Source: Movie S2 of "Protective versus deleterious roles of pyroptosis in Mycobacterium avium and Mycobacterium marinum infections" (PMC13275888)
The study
The authors infect living, transparent zebrafish larvae with mycobacteria and film or manipulate macrophages and neutrophils to test what these cells do in the infection. M. avium lacks the ESX-1 secretion system that M. marinum has.

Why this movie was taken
It is part of the live imaging of leukocytes after a local infection. About 50 CFU of E2Crimson-labelled M. avium were injected into the tail fin at 3 days post-fertilization. The line is Tg(mpeg1:mCherry-F);TgBAC(mpx:EGFP): mCherry marks macrophages, EGFP marks neutrophils. Single panel, confocal, 20x objective, one frame per minute. The printed clock runs 04:26 to 06:04, read as hours:minutes. Imaging began 1 h after infection; it is not stated whether the clock counts from infection or from the start of imaging. The frames show cyan and magenta, but the display colours are not explained, so which marker each represents is unsure. No scale is given.

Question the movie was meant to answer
How do neutrophils at an infected tail fin move over time, and where do any that carry bacteria go?

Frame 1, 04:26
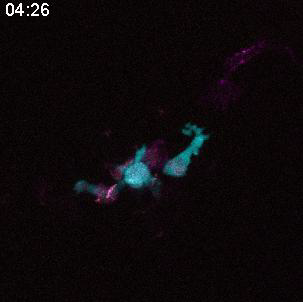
Neutrophils and macrophages both gather on mycobacteria injected into the larval tail fin, a thin fold of epidermis and mesenchyme in which leukocytes crawl through the interstitial tissue. In other zebrafish infections and wounds, neutrophils arrive by amoeboid migration, driven by actin-rich protrusions in front and myosin contraction behind. They may die locally, be eaten by macrophages, or leave again by reverse migration. A neutrophil that leaves with live M. avium could spread it, so the experiment asks how these cells move and where any carriers go.

About five and a half hours after infection, if the clock counts from the start of imaging as it does in the first-hour recording of this field, a small leukocyte cluster occupies the site. The strongly labelled cells are very probably mpx:EGFP neutrophils, judging by their compact bodies and changeable shapes. One is rounded with short protrusions. Its neighbour is polarized, its broad body drawn into an arm ending in ruffled, branching lobes, as in a crawling cell; one frame cannot tell its direction. A dimmer third cell lies against an intense, streaked patch. The remaining signal has two display tones. One, in the elongated process and fainter, stretched forms, fits mpeg1:mCherry macrophages; the other, in the streaks and in tiny isolated rods and dots around the site, fits E2Crimson M. avium. Speckle over the polarized cell's body has the bacterial tone, so ingested bacteria are likely, though overlap in depth could look similar in one frame.

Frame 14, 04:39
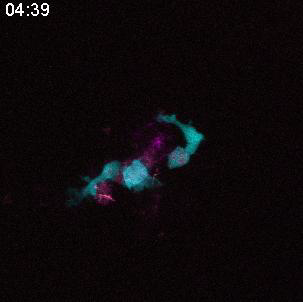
The probable neutrophils are actively probing but have not left the site. Over 13 minutes the polarized cell repeatedly throws out an arm, at 04:35 stretching until a thin strand links its lobed front to its rounded body. By 04:37 it has recoiled, and by 04:39 it has extended again in a curve. Actin probably drives the front while an adhesive or trapped rear holds, so earlier hints of crawling now look like protrusion that far outruns travel: the speckled body creeps outward by only about half its width. Its rounded neighbour barely moves, while the cell beyond it reshapes and stretches outward.

The faint, elongated second-label cell nears the cluster by 04:30 and touches the arm around 04:32, then apparently joins the patch there. Such movement suggests a macrophage being recruited. The sharp streak turns but stays local, probably bacteria held in or against a phagocyte.

The speckle stays in the polarized cell's body and spares the equally bright arm, which weakens simple bleed-through, but ingestion remains unproven.

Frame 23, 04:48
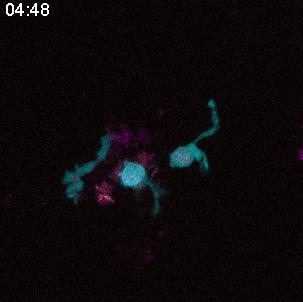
The site now holds neutrophils in two states: two probable neutrophils keep rounded bodies nearly in place, while a third moves freely. The polarized cell's thin arm reaches its longest around 04:42, then forks at 04:43; it bends, shortens and regrows, and a second branch returns at 04:45 and 04:48. Two competing fronts on a nearly fixed body suggest that actin keeps pushing without one stable leading edge to pull the rear loose. The central cell puts out a process at 04:41–04:43, withdraws it by 04:45, then regrows a longer one from the same side by 04:48.

The third cell stretches outward at 04:40, gathers away from the streaked patch by 04:43, then reaches back toward the cluster, so it has turned rather than left. Speckle marks both anchored bodies but barely this cell. Bacterial load might restrain movement, though thicker bodies could also explain the speckle.

The diffuse second-label cell spreads around the cluster while the streaks stay put, favouring a motile macrophage separate from probable bacteria. Another probable neutrophil passes at the field's edge, and the part in view carries no speckle.

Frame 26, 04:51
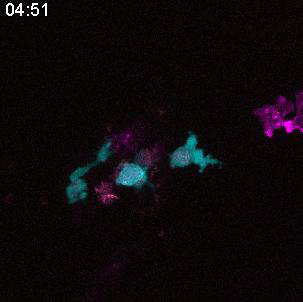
A probable macrophage is now coming into view from beyond the polarized neutrophil. From a small edge signal at 04:48, it spreads by 04:51 into broad, lobed sheets, probably actin-driven lamellipodia, with its foremost lobe toward the cluster. One cell or two is unclear, as is whether bacterial or neutrophil cues attract it. Its signal is displayed differently from the streaks and body speckle, which strengthens the split between macrophage label and probable bacteria.

The polarized neutrophil's two arms both extend far at 04:49, one swung back over the cluster, then shrink within a minute into thick lobes that branch again by 04:51. Its speckled body stays put, so this is rapid front turnover without traction. No contact with the newcomer is seen. The central neutrophil also withdraws its process.

The third neutrophil reaches the streaked patch at 04:49 but retracts by 04:50, extends briefly away, and ends as two masses joined by a thin neck. The patch stays behind: any contact was brief, with no visible uptake.

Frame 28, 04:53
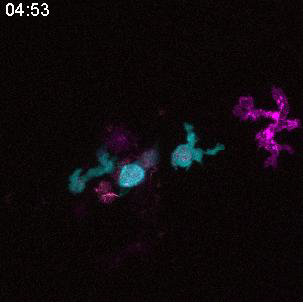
The incoming probable macrophage migrates by extending several protrusions at once. By 04:52 it has split its broad sheets into separate lobes, and by 04:53 its trailing part has cleared the field's edge, bringing almost the whole branched body into view. Its parts now look connected, favouring one cell, though two touching cells remain possible. Actin probably pushes out the lobed tips while contraction draws the rear in. One lobe leads toward the cluster and another extends along its side, so the cell may still be sampling directions.

The polarized neutrophil thins its two arms around a rounder, speckled body. One arm points toward the newcomer, but a clear gap remains.

The central neutrophil pushes out a lobe at 04:52 and loses it by 04:53. A dim object beside it shows mixed signal, possibly overlapping cells or engulfed neutrophil material. The third neutrophil draws its rear forward and bends its front toward the central cell, while the streaked patch stays put.

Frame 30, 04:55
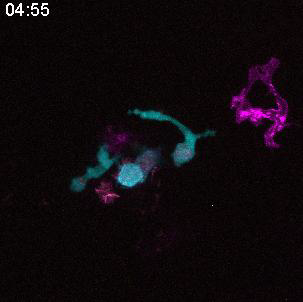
The polarized neutrophil now commits more of itself to one front. Its short arm thickens and forks at 04:54, and by 04:55 it has become a long process arching back over the cluster, while the opposite arm shortens and then regrows thinly from the same stalk. The rounded body shrinks but stays put, so cytoplasm has probably flowed forward while the rear remains held. The speckle stays in that rear, as it would if bulky cargo such as bacteria or the nucleus were left behind; the cell has not moved away.

The probable macrophage bends two lobes toward each other, and by 04:55 they appear joined around a gap, perhaps by overlapping or by passing around a tissue obstacle. Its brightest mass shifts toward the cluster as the outer processes withdraw, yet its foremost edge barely advances, suggesting the body is catching up.

The third neutrophil stretches over the cluster toward the dim mixed object at 04:54 and recoils within a minute. The central neutrophil and streaked patch stay in place.

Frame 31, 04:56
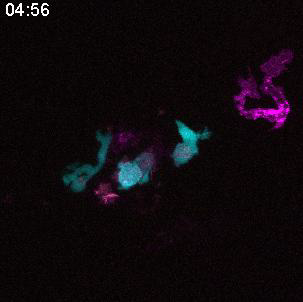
The polarized neutrophil abandons its favoured front. Within a minute the long process arching over the cluster collapses into a short, pointed stub, while the stalk beside the speckled body becomes thick and bright, as expected if cytoplasm was pulled back by actomyosin contraction once the tip failed to hold. The last note's growing commitment to one front was therefore transient. The thin opposite arm persists, and the body stays anchored.

The probable macrophage has also not committed to the cluster. Its joined lobes separate, opening the ring on its far side, which fits temporary contact or overlap better than a stable connection. Its lower process withdraws and a broad sheet spreads away from the cluster, so the body was not simply catching up behind a fixed front.

The third neutrophil extends an arm past the diffuse second-label signal while spreading a curled lobe at its opposite end, again without net departure. The central neutrophil pushes out small lobes beside the dim mixed object; the streaked patch remains in place.

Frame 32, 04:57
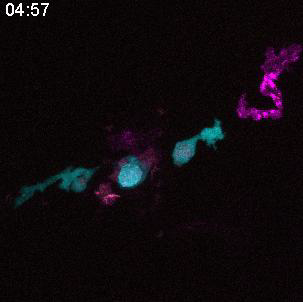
Both flanking neutrophils reverse polarity within a minute while their bodies stay put. The polarized neutrophil loses its pointed stub and fills the once-thin opposite arm, which becomes a broad, spiky head joined by a narrow neck to the speckled body. Cytoplasm has probably drained from the failed front into the surviving one, so that arm now wins the competition, though the rear remains held. The third neutrophil pulls back its arm from the cluster and sends a long process outward; its rounded rear, with faint speckle, has not followed, so this is not yet departure.

The probable macrophage shifts its brightest mass into the limb leading away from the cluster, where its broad sheet splits into lobes, and its near-side sheet shrinks. It is probably turning away, even as the neutrophil's head narrows the gap.

The central neutrophil rounds up. The dim mixed object beside it is no longer distinct, leaving faint second-label signal, which favours transient overlap over engulfed neutrophil material. The streaked patch stays put.

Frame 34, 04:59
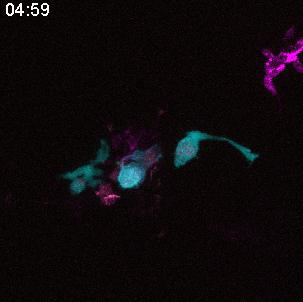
The probable macrophage is now leaving without having touched the neutrophils. It reels in its near-side limb, which shortens to a stub by 04:58 and then to a tapered tail with a faint trailing strand, while its brightest mass moves out past the field's edge. This supports the turn suspected earlier: the rear contracts behind a front directed away from the cluster.

The polarized neutrophil splits its broad head at 04:58 into two thin branches, one on the macrophage's side. By 04:59 only the other survives, as a long arm curving away to a small forked tip. Cytoplasm has probably drained back, since the shoulder thickens beside the still-anchored, speckled body. The newcomer evidently did not capture this cell's polarity.

The third neutrophil holds its outward process at 04:58, then loses it and reaches toward the diffuse second-label signal, so its departure has again failed.

Beside the central neutrophil, a dim mixed fan with a thin second-label rim appears. Its return reopens engulfed neutrophil material as an alternative to overlapping protrusions.

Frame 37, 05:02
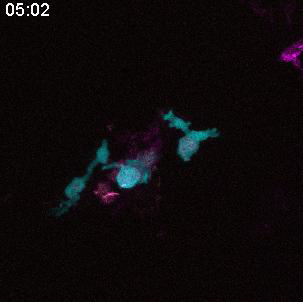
The flanking neutrophils remain in a tug-of-war between competing fronts, with neither cell leaving. The polarized neutrophil shortens its arm into a forked head at 05:00, extends a thick, hooked arm at 05:01, then withdraws much of it by 05:02 while a ragged second arm emerges on the cluster side. Its body stays put, so actin protrusion is again outrunning traction.

The third neutrophil stretches past the diffuse second-label signal from 05:00. By 05:02 a thin neck links that arm to the body, while another process extends outward, leaving the body held between opposing ends. Its body is speckled too, but more weakly than its neighbours'. Neutrophils of similar thickness in the first-hour recording of this larva lack such speckle, so a smaller bacterial load is likelier here than a body-thickness effect; it might help explain why this cell moves more, but load has not been shown to hold the others.

The probable macrophage continues retracting its tail and has almost left view. The central neutrophil sends a thin process toward the third cell. The dim mixed object persists beside it, more like a lasting structure, perhaps a deeper cell or engulfed material, than momentary overlap. The streaked patch stays put.

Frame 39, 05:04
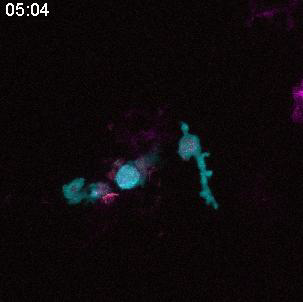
The polarized neutrophil has flipped its protrusive pole across its anchored body. By 05:03 one arm is gone and the body has broadened, with ragged feet on its far side. By 05:04 a long, side-budding arm extends from there, leaving a small bead of the old front. Cytoplasm and actin assembly have probably been redirected, while the speckled rear still holds.

The third neutrophil draws in both ends by 05:03, then gathers into a curled mass and reaches a second lobe into the streaked patch by 05:04. Mixed signal replaces the patch's diffuse part, while the sharp streaks remain beside it. This is its closest contact yet and could be early uptake, but overlap in depth is equally possible.

The central neutrophil rounds up. The dim mixed object beside it now stretches outward, favouring a living, deeper cell over engulfed debris. Macrophage signal reappears farther along the field's edge, so the visitor, or another macrophage, remains nearby.

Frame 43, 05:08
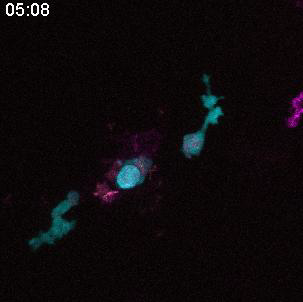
The third neutrophil has now made its first real departure. Still against the streaked patch at 05:05, it pushes a branching front outward by 05:06, trails a thin tail toward the patch at 05:07, and by 05:08 has drawn in that tail as a small rear knob, leaving a clear gap. Its front has probably gained traction, letting myosin contraction free the rear. The patch and its diffuse part stay behind, so the mixed signal at 05:04 was more likely overlap than bulk uptake. Faint speckle in the knob leaves a few carried bacteria possible but unproven.

The polarized neutrophil stretches one smooth arm to its full length at 05:05, then pulls in more than half of it by 05:06 as a branched front erupts on the macrophage's side; the old arm is gone by 05:07. By 05:08 the new front has become a long, beaded arm away from the cluster, but the body stays held.

The macrophage pushes a lobe back into view until about 05:07, then partly withdraws without contact. The central neutrophil stays rounded and in place.

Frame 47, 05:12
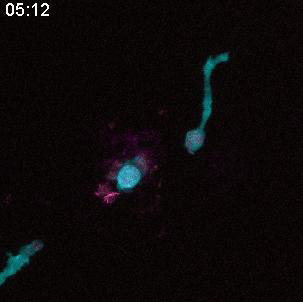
The third neutrophil turns its departure into sustained migration away from the site. It stretches a long, thin front outward while its rear knob barely moves until 05:09, then pulls the knob forward in large steps through 05:11 as the front passes out of view. This is front traction followed by rear contraction, the coupling its neighbour lacks. By 05:12 the rear has nearly paused and the visible cell is thicker and spikier, perhaps as cytoplasm gathers behind the hidden front. Faint speckle of the bacterial tone travels in the knob and is absent from the thicker, EGFP-brighter front, so body thickness and EGFP bleed-through do not explain it. A light load of carried M. avium is the likeliest reading, though single bacteria are not resolved. The streaked patch, the probable bacterial deposit, stays behind.

The polarized neutrophil tries forked fronts until 05:10. By 05:11 one long arm dominates, and by 05:12 it has thickened and lost its side spike, yet the body hardly shifts.

The macrophage slips out of view without contact. Beside the central neutrophil, a bright process arches around the dim mixed object at 05:10, then withdraws.

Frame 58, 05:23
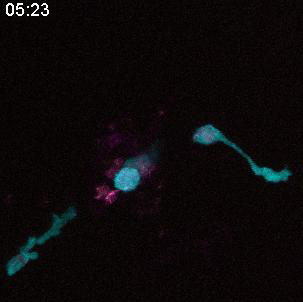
The third neutrophil has reversed course, so its departure was a temporary excursion. Its rear is drawn almost out of view by 05:18, sprouts spiky protrusions in several directions at 05:19–05:21, then by 05:23 the cell sends a long, branched arm back toward the cluster. Its old front has probably lost dominance and actin assembly has moved to the former rear side. Much of it was hidden at the field's edge, but the wider recording of the same larva follows one cell turning there. Faint speckle stays in its thick body, now behind the new front, so any bacteria it carries are turning back with it.

The polarized neutrophil stretches its arm to great length on a hair-thin neck at 05:13, swings it to a new side by 05:16, shortens it, briefly puts out a small foot toward the cluster at 05:19, contracts by 05:21, then re-extends with a bulky head by 05:23. Its body has crept outward by more than half its width, its largest shift so far, so traction is weak but not absent.

The central neutrophil probes with thin processes but stays rounded. Beside it, the dim object spreads a fan, again favouring a living deeper cell or an out-of-focus process over debris. The streaked patch stays put.

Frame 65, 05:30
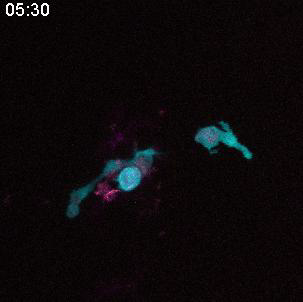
The third neutrophil has now migrated back to the infection site, turning its reversal into a real return. Its forked front reaches near the streaked patch at 05:24, but by 05:26 the cell has collapsed into a compact, spiky mass short of it. It then re-extends two competing arms while its rear keeps following, and by 05:30 it stretches along the diffuse second-label signal behind the central neutrophil. Cues from the site probably re-bias its front, with rear contraction turning that into travel. Any faintly speckled cargo would thus have been brought back, not spread.

The dim object sprouts its own processes before this arm arrives, strengthening the case for a living, deeper cell. At 05:30 their borders merge, so contact and overlap cannot be separated.

The polarized neutrophil still cycles its arm, fanning the tip at 05:29 and recoiling by 05:30, while its body stays fixed; the earlier creep has not continued. The central neutrophil remains rounded, now with a brighter rim around a speckled interior, perhaps a nucleus or vacuole excluding EGFP. The streaked patch stays put.

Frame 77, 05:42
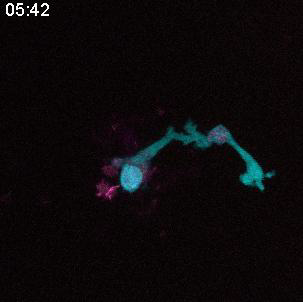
The third neutrophil has crossed the infection site and now reaches the polarized neutrophil. It forms short, branching fronts beside the streaked patch until 05:36, then gathers against it at 05:38. By 05:40 the cell has left that side, and a bright lobe emerges across the central neutrophil. By 05:42 a long arm runs from there to the polarized cell's body, with a faint rear still by the diffuse second-label signal. That fits a front gaining traction and pulling the cell through, and the wider recording follows the same neutrophil along this path; the branched junction may still include a process from the polarized cell. The streaked patch stays behind, and no bacteria are seen to be drawn out of it.

The polarized neutrophil cycles between compact and multi-armed until 05:38, then keeps a single outward arm that thickens to a bulky head. Its body shrinks to a small speckled cap and shifts outward by about half a body width, suggesting cytoplasm has moved forward while the rear begins to yield. This precedes the apparent contact, so contact did not start it.

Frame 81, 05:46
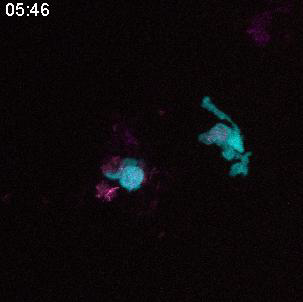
The third neutrophil has now left the infection site by squeezing its whole body along the arm it laid down. Its rear clears the cluster between 05:42 and 05:43, then shortens against the polarized neutrophil by 05:46, as expected when a front holds and myosin contraction hauls in the rear. A dim cell remains behind around the central neutrophil, so the long arm was mostly the third neutrophil's. Faint speckle travels in its thick rear, consistent with a light bacterial load; the streaked patch stays put.

The two neutrophils now overlap, and new fronts fan beyond them, ending as a thin arm and a forked foot whose owners cannot be separated. The polarized cell's speckled body has paused since 05:42, so its outward creep has stalled as its neighbour arrived, which may be coincidence.

At 05:45 the deeper cell curls a process around the diffuse second-label signal, then shifts it to the other side by 05:46. This could be attempted engulfment or mere overlap. A dim, probable macrophage appears at the field's edge from 05:44, not necessarily the earlier visitor, still without contact.

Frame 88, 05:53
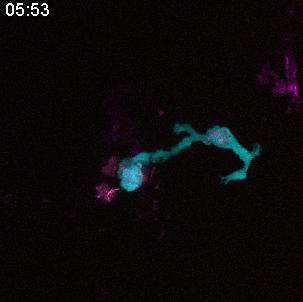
Neutrophil fronts have reconnected the infection site with the outlying neutrophil pair, this time growing from both sides. The pair drops its old arm by 05:47, fans out several fronts at 05:48 and gathers by 05:50. A process toward the site then branches at 05:52, just as the cell behind the central neutrophil sends out its own arm. By 05:53 the two form one strand, probably by meeting tips, though overlap in depth could look the same. A shared attractant or signals between the cells could align them; neither is tested here.

The speckled outlying body barely moves and keeps a hooked arm on its far side. The two neutrophils lie over each other, so only one speckled body stands out, but the process toward the site is dimmer in EGFP than the far arm, as the third neutrophil has been throughout. It is therefore probably the third cell probing back toward the site while its neighbour keeps its front outward.

A probable macrophage spreads lobes along the field's edge, without contact. The streaked patch stays put, with no visible bacterial transfer along the strand.

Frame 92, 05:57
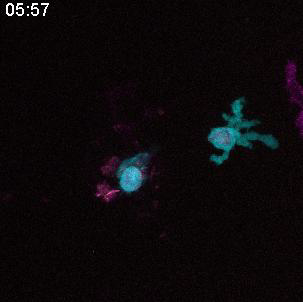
The link between the infection site and the outlying neutrophils breaks within a minute: by 05:54 only short lobes remain on their site-facing side. Such rapid loss suggests a brief meeting or overlap of protrusions, not a stable bridge. The pair then rebuilds its fronts on the opposite side. A bright far arm lengthens at 05:55 and is pulled into a thick stub by 05:56, while several dimmer branches spread toward the macrophage's side by 05:57. The dim branches match the third neutrophil's weaker EGFP, so that cell is probably turning its front away from the site while it still lies over its neighbour. Actin assembly has probably shifted across the cells, but the shared body hardly moves and a small foot persists behind, so the new polarity has not produced travel.

Only one rounded, strongly speckled body is distinct, because the two cells overlap. The speckle keeps a compact, oval outline in the bacterial tone.

The deeper cell withdraws its arm, then spreads a dim fan outward by 05:57. The macrophage narrows and slides along the field's edge without visible contact. The central neutrophil and streaked patch stay in place.

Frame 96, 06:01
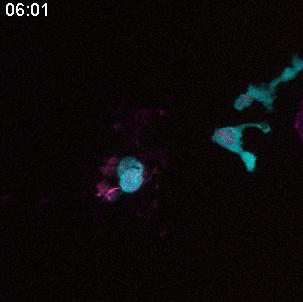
The overlapping pair now separates into two neutrophils, and one is leaving. The departing cell pushes a front away from the infection site at 05:58, and by 05:59 a second, faintly speckled body slides out of the one that stays. By 06:00 its front passes out of view while its curled rear is still touched by its neighbour's arm; by 06:01 a clear gap separates them. Front traction with rear contraction probably pulled it free. Division is unlikely, since neither cell rounded up first. This is the third neutrophil in all likelihood: its EGFP and speckle are as weak as before, and the wider recording of the larva follows it through the overlap.

The two cells differ in load. Speckle is strong and compact in the cell that stays and faint in the one that leaves, while the leaving cell's thickest, brightest part has almost none, which suits different numbers of bacteria better than a nuclear or thickness effect. The remaining neutrophil keeps two opposing arms.

The macrophage recedes without visible contact. The deeper cell gathers into a rounded form against the central neutrophil, and the streaked patch stays put.

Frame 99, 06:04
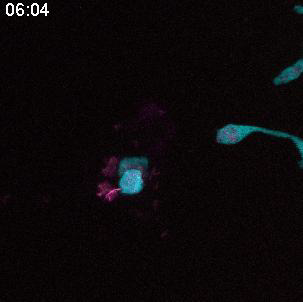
The third neutrophil continues away from the infection site in coordinated steps. It gathers into a compact, elongated form by 06:02, pushes its front past the field's edge by 06:03, and draws its faintly speckled rear after it by 06:04. The rear's steps lengthen, as expected when a gripping front is followed by myosin contraction. The separate signal farther along the edge is its own front, which the wider recording shows bending back into this field.

The remaining neutrophil resolves its two-arm conflict: one arm vanishes by 06:02 while the other extends, spreads a transverse head and leaves the field as a long process. That head comes very close to the macrophage at 06:02, with contact uncertain, before the macrophage slips from view. The thick, strongly speckled body barely follows, so this is polarization, not yet brisk departure, although over the whole movie it has crept about three body widths outward.

At the site, the central neutrophil only probes briefly, and the deeper cell flattens against it. The streaked patch, probably the main bacterial deposit, stays put. The movie thus shows neutrophils leaving and returning, very probably with M. avium inside, while uptake itself is never caught.

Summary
Neutrophils crawl through the tail fin by coupling actin-driven fronts to contraction of the rear. When the two are poorly coupled, fronts form and collapse while the body lags. From 04:26 the probable neutrophils behave in three ways. The central one stays rounded beside the streaked patch, probably the main M. avium deposit; the authors' macrophage tracks also place a motionless macrophage there, so the bacteria may lie inside it. A third cell leaves at 05:05–05:12, returns by 05:30, crosses the site by 05:43, lies over the polarized cell until 05:57, and leaves again at 05:58–06:04. The authors' tracking of a wider field supports this path, including the turn beyond the edge and the overlap.

The polarized neutrophil remakes its fronts every minute or so while its body creeps outward, about two and a half body widths by 05:42 and three by 06:04, with a pause from 05:42 to 05:57.

A branched, motile cell, probably a macrophage, approaches at 04:48–04:55, turns away by 04:59 and revisits the edge until about 05:10. A probable macrophage, perhaps another, appears from 05:44. Neither makes clear contact. The patch stays in place throughout.

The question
The movie answers the question largely. Neutrophil movement is clear: one stays (04:26 to 06:04), one drifts outward (compare 04:26, 05:04 and 05:42), and one makes an excursion, returns, crosses and leaves (05:08, 05:30, 05:43, 06:01–06:04). The exits are not final: in the wider recording the third cell is back at the site by about 06:30 and leaves again later. The polarized cell is still nearby when a macrophage reaches it at about 06:40; it then breaks into pieces.

Carriage is likely but not proven. The speckle has the display tone of the isolated bacteria. It is strong in the polarized and central bodies, faint in the third cell, absent from equally bright arms and from that cell's thickest part, and absent from some whole neutrophils in the first-hour recording of this larva. A general nuclear, thickness or EGFP bleed-through effect is therefore unlikely. The slow leaver is the more heavily speckled of the two leavers. No uptake from the patch was seen, and single bacteria are not resolved inside the cells.

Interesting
1. The polarized neutrophil's fronts turn over far faster than its body moves. Weak traction, competing cues or a heavy bacterial load could explain this. I am confident of the mismatch, not the cause. Imaging F-actin and myosin reporters, then inhibiting ROCK or integrins, would test it.

2. The third neutrophil left and returned, so leaving the site need not mean dispersal. In zebrafish wounds, Cxcr1 promotes clustering while Cxcr2 supports the two-way motility that lets neutrophils disperse [PMC6856356], so this cell may be moving between such states. I am confident of the path, not the signal. Photoconverting single neutrophils with Cxcr2 or Cxcr4 blocked would test this.

3. The central neutrophil stayed rounded for 98 minutes beside the patch, with a dimmer cell of probable neutrophil label flattened against it by 06:04; the authors' track holds it there from the first hour. It could be heavily infected, dying, or about to be engulfed. I am sure it stayed, but unsure why. Z-stacks with a death reporter, a nuclear label and separate E2Crimson, compared with uninfected injections, would test this and confirm the speckle.

